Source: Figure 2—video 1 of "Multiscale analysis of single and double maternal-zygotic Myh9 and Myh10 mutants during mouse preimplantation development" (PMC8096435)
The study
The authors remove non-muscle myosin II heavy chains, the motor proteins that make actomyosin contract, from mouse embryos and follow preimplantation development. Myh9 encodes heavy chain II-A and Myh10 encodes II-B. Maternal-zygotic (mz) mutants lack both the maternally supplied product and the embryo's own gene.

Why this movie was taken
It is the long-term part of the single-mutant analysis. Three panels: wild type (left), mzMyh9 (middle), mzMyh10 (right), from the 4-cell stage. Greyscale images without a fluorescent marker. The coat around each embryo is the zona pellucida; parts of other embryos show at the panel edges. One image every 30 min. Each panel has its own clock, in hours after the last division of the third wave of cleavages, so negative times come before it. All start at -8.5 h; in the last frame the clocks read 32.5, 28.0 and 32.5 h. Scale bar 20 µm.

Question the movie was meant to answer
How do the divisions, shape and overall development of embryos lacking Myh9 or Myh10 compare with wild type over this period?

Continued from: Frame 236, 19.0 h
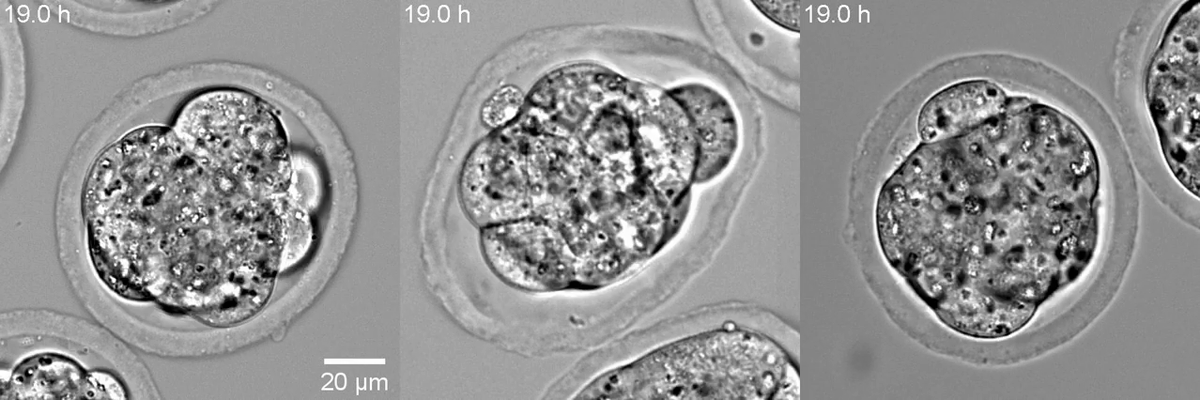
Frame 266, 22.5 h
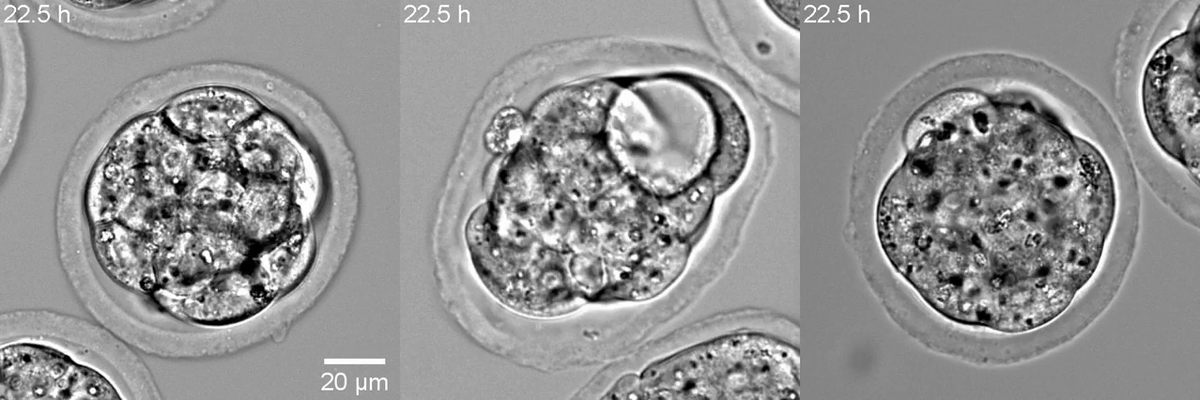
The mzMyh9 embryo begins to accumulate fluid, so cavity opening does not require II-A. The internal outline I left undecided at 19.0 h becomes a rounded compartment by 19.5 h and a smooth, angular space by 20.0 h, probably an early lumen. It is gone from view by 20.5 h, then a small gap appears beside the right-hand cell at 21.5 h and swells into a round cavity about 27 µm wide by 22.0 h and 37 µm by 22.5 h. Ion transport probably draws in water, and leakage through immature seals or a nearby division could explain the earlier collapse, though refocusing may contribute. An intracellular vacuole cannot be excluded.

Wild type smooths its lobes by 20.0–21.0 h, regaining compaction after probable mitoses. By 22.5 h boundaries around several small cells sharpen, but no clear cavity is visible.

mzMyh10 flattens its upper cell to a thin cap by 20.0–20.5 h, which domes again by 21.5 h and is lower at 22.5 h; its contact remains unstable, with no visible cavity. One mutant cavitating first does not establish a genotype effect.

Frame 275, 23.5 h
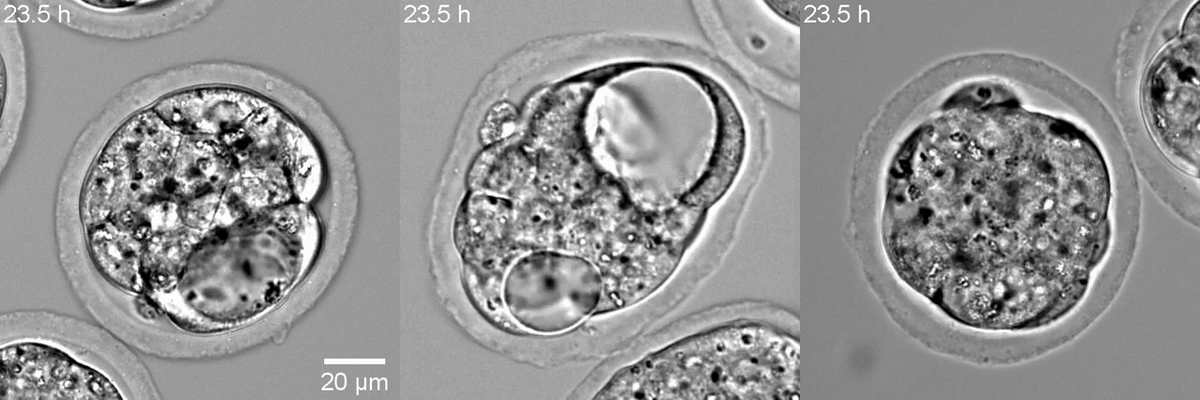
Wild type now opens its own blastocoel, so mzMyh9's lead is only a few hours at most. At 22.5 h a dark wedge lay between its lower-right cells, perhaps fluid already widening the contact. A clear space is there by 23.0 h and reaches about 40 µm across by 23.5 h, while an outer cell thins around it. Ion transport probably draws in water, and sealed outer junctions retain it.

mzMyh9's first cavity keeps growing, from about 36 to 44 µm, so this time the fluid is held. A second compartment swells at the opposite end from a small round body at 22.5 h, tripling to about 30 µm. Two cavities could be separate lumens not yet merged, or the smooth-walled second one could be an intracellular vacuole. An upper-left cell rounds at 23.0 h and partly flattens again, without visible division.

mzMyh10 shows no cavity. Its upper-left dome merges into the mass by 23.0 h, leaving a small cap on top by 23.5 h, so its outer contacts keep remodelling.

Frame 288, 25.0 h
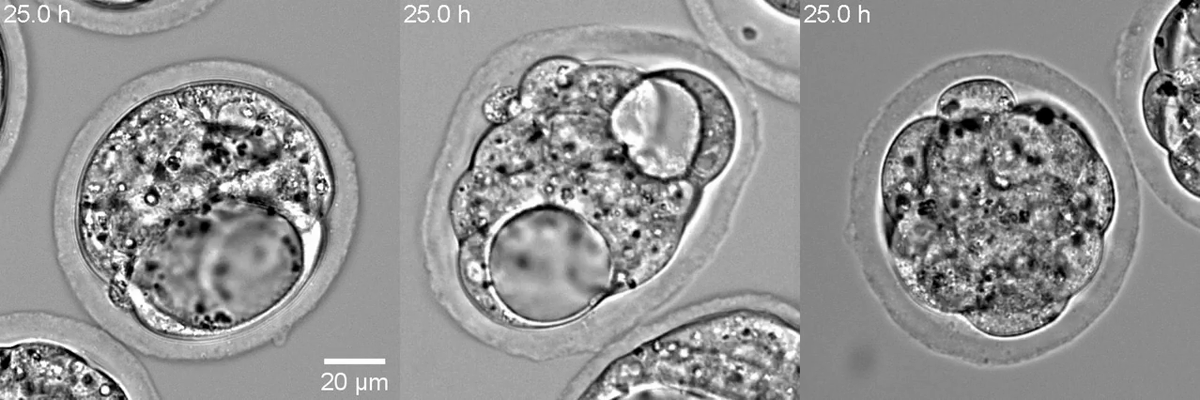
The mzMyh9 embryo loses much of its first cavity, so my claim at 23.5 h that its fluid was now held was premature. That cavity widens to about 48 µm by 24.0 h, then shrinks to about 40 µm by 24.5 h and 29 µm by 25.0 h. Its right-hand wall thickens into a rounded dome and the embryo draws back from the zona there, as if a stretched cell were recoiling after fluid escaped. The opposite compartment meanwhile grows steadily from about 32 to 40 µm. Fluid could be passing between them, but that gain looks too small to account for the loss, so leakage is probably involved, though focus may exaggerate the shrinkage. The second could still be a vacuole.

Wild type also forms a second fluid space, so this is not peculiar to II-A loss. A smooth, round compartment about 14 µm across appears opposite the main cavity at 24.0–24.5 h and is only a pale crescent by 25.0 h, emptied, drained into the larger lumen or turned out of focus. The main cavity meanwhile expands from roughly 40 to 54 µm as the right flank smooths, consistent with sealed junctions and continued pumping.

mzMyh10 still shows no cavity. Its cap domes again by 24.5 h and notches deepen between its flanking cells, perhaps through mitotic rounding, but no furrow is seen.

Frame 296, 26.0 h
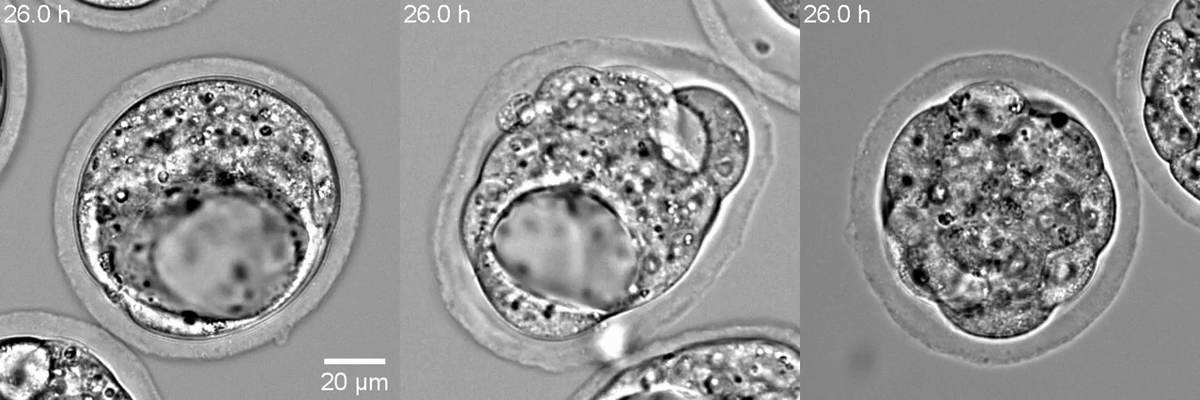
The mzMyh9 embryo is probably concentrating its fluid in one cavity. Its first cavity partly refills, from about 29 to 33 µm wide by 25.5 h, then falls abruptly to a sliver about 15 µm wide by 26.0 h, while the opposite one widens steadily from 40 to 48 µm. Fluid could pass along intercellular channels toward the larger, lower-pressure lumen, as proposed for lumen coarsening in mouse embryos (PMC8445475). Leakage is also possible, and the embryo turns at 26.0 h, so the sliver may exaggerate the loss. The second compartment changes from round to angular, which makes a lumen shared by several cells more likely than the vacuole I kept open.

Wild type now has one large cavity, its small second space no longer visible, and its outline rounds off against the zona as the lower-left notch fades. This fits a sealed, stretched trophectoderm, although the changing inner edge of the cavity partly reflects focus.

mzMyh10 still has no clear cavity, but a small pale gap about 10 µm wide opens among its lower-left flank cells at 25.5–26.0 h and may be its first fluid. Its cap sinks toward the mass by 25.5 h, and boundaries sharpen around small flank cells, perhaps after divisions or through refocusing.

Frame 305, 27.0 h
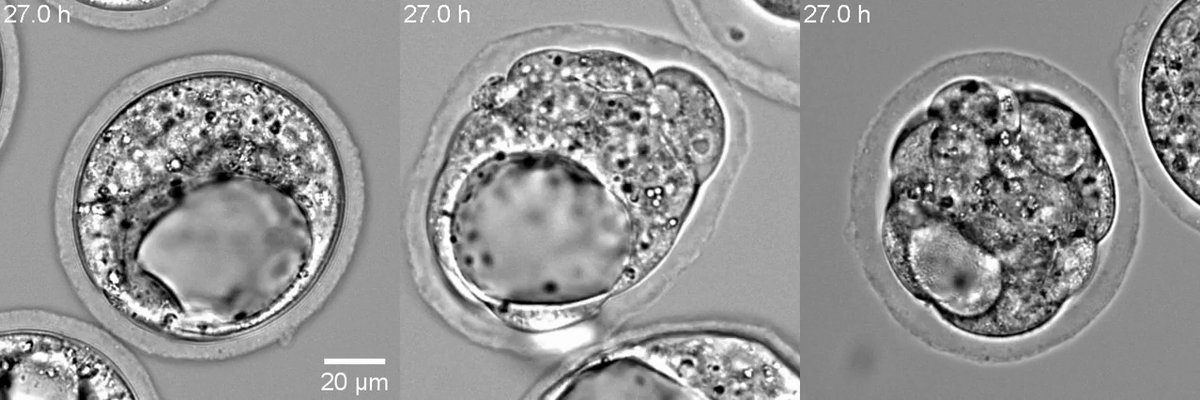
The mzMyh9 embryo now holds its fluid in one blastocoel, supporting the idea that its two lumens were competing. The first cavity narrows to a slit by 26.5 h and is gone by 27.0 h, when its former outer-wall cell, showing a round nucleolus-like body, lies flush against the mass. The other cavity widens from about 48 to 54 and then 59 µm, and its flank wall thins. Fluid probably passed between cells into the larger lumen, with pumping adding more. A basal wall cell domes into the lumen at 26.5 h, then flattens by 27.0 h, probably stretched by pressure.

mzMyh10 shows its first clear fluid space. A pale patch in the lower-left flank at 26.5 h becomes a smooth oval about 30 µm across by 27.0 h. Fluid accumulation therefore probably does not require II-B, but an intracellular vacuole is equally possible; its other cells remain lobed.

Wild type keeps its single cavity, whose lower-left edge extends between cells into a sharp corner, as expected of an intercellular lumen.

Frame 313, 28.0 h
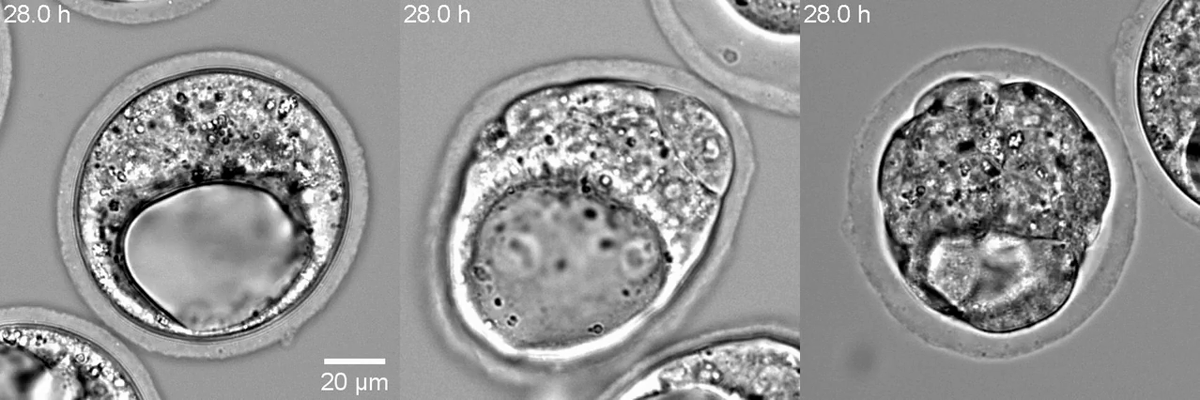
The mzMyh10 embryo probably starts to form a true blastocoel. Its fluid space rounds up from about 30 to 37 µm by 27.5 h, then by 28.0 h becomes angular, with a flattened upper edge that continues into a straight boundary between cells. That shape favours an intercellular lumen over the vacuole I left open, though a thin granular cell overlies it and the view may have shifted. The flank notches also fade as its outer cells flatten together, so the embryo seals into a smoother outline without II-B.

mzMyh9 keeps a single cavity, now about 63 µm wide. Two pale, rounded nuclei lie over it, as expected of thin trophectoderm cells stretched across the lumen; a focus shift exposes them. The upper-right cell, domed at 27.0 h, flattens into the outline, probably as pressure rises.

Wild type's cavity widens from about 57 to 62 µm, and its lower-left wall cell thins, consistent with continued pumping behind sealed junctions.

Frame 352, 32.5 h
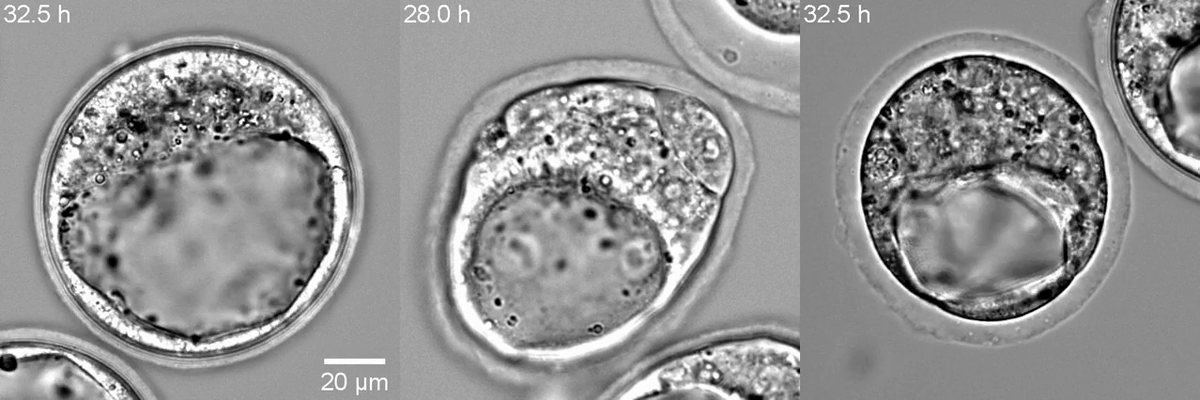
The wild-type embryo expands as a blastocyst. Its cavity widens from about 60 to nearly 90 µm, while its trophectoderm thins and the cells opposite are confined to a cap, probably containing the inner cell mass. The zona also thins around the enlarging embryo, as expected if continued pumping behind sealed junctions builds pressure.

mzMyh10 first nearly loses its cavity. By 28.5 h rounded cells bulge beside it and it is a flattened space about 24 µm wide; by 29.0 h only a bright remnant about 13 µm across is visible, so the sealing I described at 28.0 h was premature. Leakage or mitotic rounding of wall cells could cause this, with focus adding to it. The cavity then refills from 29.5 h, reaching about 31 µm at 30.0 h and about 57 µm by 32.5 h, as the lobes flatten into a smooth outline. II-B is therefore not required to reseal, hold fluid or form a blastocyst, although this embryo's cavity remains smaller and opened later than wild type's.

mzMyh9 is held at its last recorded frame, 28.0 h, so its stillness is not developmental arrest. It had already formed a blastocoel, but its later expansion is unknown.

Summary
A preimplantation embryo cleaves, compacts and then pumps fluid into a cavity. Myosin II cuts daughters apart and tenses free surfaces, which helps adhesive contacts spread. All three embryos completed the third cleavage by about 0 h. Wild type compacted most by 5.0 h, while mzMyh9 cells adhered but stayed domed. During the fourth cleavage (about 8–12 h) and probably the fifth (from about 18 h), cells bulged out, probably through mitotic rounding, and then re-adhered. mzMyh9 compacted durably only by about 17 h; mzMyh10 was near-spherical by 16 h apart from one upper cell that was almost extruded and kept protruding.

Fluid appeared in mzMyh9 transiently at 19.5–20 h and clearly by 22.0 h, in wild type at 23.0 h, and in mzMyh10 at about 27 h. mzMyh9 formed two cavities, then resolved them into one by 27.0 h; wild type briefly held a small second space at 24.0–24.5 h. mzMyh10 nearly lost its cavity at 29.0 h and refilled it. By 32.5 h wild type was an expanded blastocyst with a cavity near 90 µm wide, and mzMyh10 a smaller one at about 57 µm. mzMyh9's record ends at 28.0 h, with a cavity about 63 µm wide.

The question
The movie answers partly. Both mutants divide, adhere and form a blastocoel, so neither heavy chain alone is indispensable for these steps, probably because the other compensates. mzMyh9 differs most in shape: compaction is weaker and slower (5.0 and 11.0 h), yet its cavity opens no later than wild type's (22.0–23.0 h). mzMyh10's 8-cell compaction cannot be ranked because its view changes, but it cavitates later (27.0–28.0 h) and is smaller at 32.5 h. Third-cleavage divisions are seen in all three embryos (−1.5 to 0 h), including a wild-type furrow at −1.5 h; later ones are clear only in mzMyh9 (9.0 to 9.5 h). Overlap prevents cell counts, so failed or missed later divisions cannot be excluded. This matters because another mzMyh9 embryo in the same study splits a blastomere at its third cleavage and then appears to re-form one larger cell within about an hour. One embryo per genotype cannot establish a consistent delay.

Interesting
1. mzMyh9 opened two fluid compartments, and one shrank as the other grew (23.5–27.0 h). Lumens in mouse embryos are thought to coarsen by exchanging fluid through the intercellular space (PMC8445475), with leakage probably contributing here. Two spaces are not specific to II-A loss: wild type had one briefly, and a myosin-competent embryo with half the usual cell number held two from 31 to 35 h before only one was visible. Fewer, larger cells could therefore be the link. I am moderately sure the lumens competed, less sure both were intercellular. Cell counts, with a fluid-phase dye and membrane marker imaged in 3D, would test this.

2. mzMyh9, the slowest to compact, cavitated first. Cavitation may follow developmental time or polarity maturation rather than complete compaction or cell number. The order is clear here, but its link to genotype is weak. Nuclear counts, polarity markers and lumen timing across many embryos, including size-matched wild types, would test this.

3. An upper mzMyh10 cell bulged at 15.5 h, was almost extruded by 16.0 h, and an upper cell then repeatedly spread and domed until 25 h. It could have unstable contact tension, or be rounding for mitosis; rotation may contribute, so confidence is low. Membrane and chromatin markers, with micropipette tension measurements, would distinguish these.

